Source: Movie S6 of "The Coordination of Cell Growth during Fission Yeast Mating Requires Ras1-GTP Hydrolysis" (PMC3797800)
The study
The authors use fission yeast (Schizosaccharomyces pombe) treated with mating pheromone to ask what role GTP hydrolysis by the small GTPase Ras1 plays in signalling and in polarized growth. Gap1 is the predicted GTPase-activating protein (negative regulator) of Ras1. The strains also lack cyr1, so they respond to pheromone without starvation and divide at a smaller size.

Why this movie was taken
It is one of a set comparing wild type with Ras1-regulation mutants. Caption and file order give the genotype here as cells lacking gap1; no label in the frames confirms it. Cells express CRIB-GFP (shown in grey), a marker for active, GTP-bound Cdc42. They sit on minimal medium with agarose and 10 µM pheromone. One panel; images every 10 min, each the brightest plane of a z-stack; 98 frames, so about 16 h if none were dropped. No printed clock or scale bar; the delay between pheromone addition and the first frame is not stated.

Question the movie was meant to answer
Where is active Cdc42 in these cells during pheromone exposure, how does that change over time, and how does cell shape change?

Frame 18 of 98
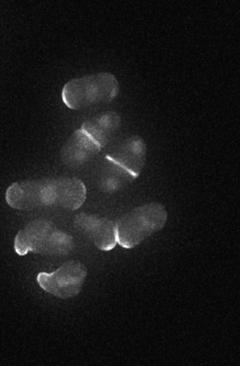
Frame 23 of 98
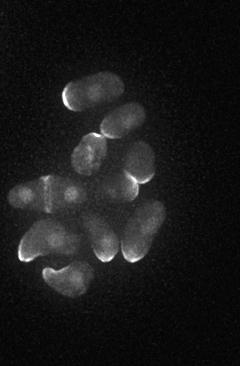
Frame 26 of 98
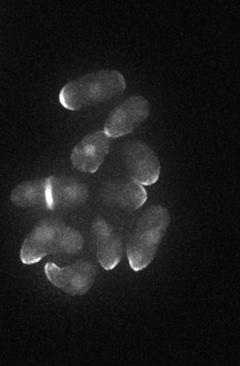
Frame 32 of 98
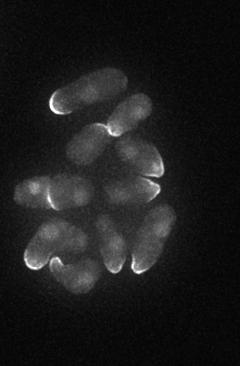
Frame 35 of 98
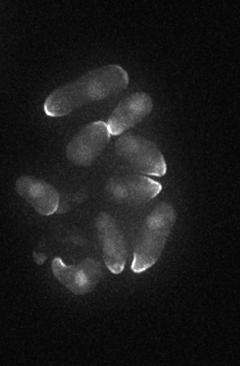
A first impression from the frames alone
Sister projections bend and converge on each other although pheromone is supplied throughout the medium. Seen: the lowest sisters start separated, yet the upper hook bends down and the lower hook bends up until the tips meet. The long cell's daughters start with a gap between their tips. The right-hand one has active Cdc42 biased to its inner side, and the tips meet by about frames 47-53. The other two pairs also keep zones facing the sister. New-end inheritance cannot easily explain the lowest pair, because the lower sister moved its zone away from its new end. Inference: a local sister-derived cue (secreted factor, local pheromone degradation or contact mechanics) may bias the zone.

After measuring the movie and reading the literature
Sister yeast tips meet, without proven attraction
In 3 of 4 sister pairs of mutant yeast in added pheromone, growing tips lie together because they start from ends already touching at division; one pair curls together from separate ends, and the movies cannot tell attraction from chance.

Fission yeast told to mate grow a projection from a site marked by active Cdc42. The first reader saw sister projections converge in added pheromone and suspected a sister-derived cue. The test that would decide this, tip angles against shuffled neighbours in many pairs, cannot be run on four pairs; flow or sister removal needs a new experiment. Cause is therefore untested.

What is seen: 1 of 4 gap1 pairs, the lowest, curls together across a gap. Its Cdc42 zones go from 56.5 px apart at frame 4 to 20.5 px at frame 28, with contact at about frame 27. Up to frame 24 the bodies approached by only about 6 px, so drift is not the cause. The long cell's daughters start in contact, part by 8-12 px and close again by frames 46-49. The right-hand pair stays mostly 2-6 px apart and the upper pair touches nearly throughout.

So 3 of 4 pairs begin with adjacent new ends: daughters hinge into a V and Cdc42 stays on the ends just made. The wild-type pair in S5 starts the same way and makes parallel tubes. By eye, 3 of 6 scorable control pairs keep tips adjacent and 3 do not; in S7 and S8 zones jump to the opposite end. That argues against a strong sister cue, but also shows that the end default is loose.

Evidence against my reading: the lowest pair uses old ends, not new, and its lower zone turned about 55 degrees toward the sister; the upper turned less. The long pair re-closed its gap. Wild-type tips first drew closer, about 28 to 20 px, before parting to 30. One wild-type sister in S1 elongated away from the junction. After its sister lysed, the lowest survivor kept its tip zone until about frame 44, then lost it. Against a cue, a gap1 cell beside only lysed neighbours also bends, and 0 of 3 other CRIB movies show hooking.

The strain table narrows the cue: the CRIB strains are M type, cannot switch, and lack the P-factor protease Sxa2. Self-made P-factor and Sxa2 sinks are unlikely; mechanics or an unknown factor remain.

Figure 9 shows these cells but marks only extra growth sites. The nearest known result, that mutants with constitutive pheromone signalling default to poles and prefer sisters, is in a review. New here is one curling pair and one re-closing pair. An Expression of Concern covers Figures 6-8.

Verdict: convergence is real in one pair and partial in another; attraction is not supported.

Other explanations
1. Autocrine pheromone between sisters. AGAINST: listed CRIB strains are mat1-M with mat2/3 deleted (Table S3), so cannot switch to P; M cells sense P-factor and secrete M-factor (established). Untested in this movie. About 0.03.
2. Local P-factor destruction by Sxa2. AGAINST: strains carry sxa2>lacZ, i.e. lack Sxa2; it should also push tips apart (inference). Another protease is untested. About 0.03.
3. Contact mechanics, residual wall tether or agar confinement. FOR: tips begin attached; the long pair closes slowly; wild-type tubes also first draw closer. AGAINST: the lowest tips approach across 35 px with no visible bridge. No force measurement. About 0.4 for the long pair's re-closure.
4. Unknown sister-derived cue. FOR: both lowest hooks turn inwards; after the sister lyses (frame 34) the zone stays on the tip to about frame 44, then leaves for the flank at 47-53 and later the concave side. AGAINST: 1 of 4 pairs; lag of about 13 frames; zones also wander in cells with living sisters; 0 of 3 other CRIB movies; a gap1 cell with only lysed neighbours still bends (S2). About 0.12.
5. Drift or focus artefact in the lowest pair. AGAINST: bodies move about 6 px while zones close about 31 px. About 0.03.

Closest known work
PMC3718343 (review, opened passages) is nearest: it reports Bendezu and Martin's finding that mutants with constitutive pheromone signalling lose zone exploration, default to a cell pole and prefer sisters. Same: pole use and sister-adjacent growth under strong signalling. Differs: those cells mate with real partners; here all cells are M in added P-factor. Left as new: one old-end pair curling together, and one pair re-closing a small gap. The original paper was not opened.
PMC6070293 (opened passages): Ras1-Gap1 patch model; without Gap1 the patch spreads. No sister convergence in the passages read.
PMC13108886 (opened passages): ras1.G17V prolongs cortical CRIB-GFP, often at elongated tips; Sxa2 as negative feedback. No sister convergence in the passages read.
PMC13741952 (abstract opening only): inherited old-end dominance after division; relevant to the lowest pair's old-end choice, in vegetative cells.

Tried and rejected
Watershed segmentation merged cells, not used. The two-zone tracker worked on the four gap1 pairs but failed on control movies by losing pairs or jumping to nuclei; those numbers were discarded and gridded crops read by eye. A first isolated-cell measurement merged in most frames and was replaced by region-limited masks, unreliable after about frame 24. A shuffled-position test was not run: too few pairs. Bendezu and Martin's paper did not appear in the searches.

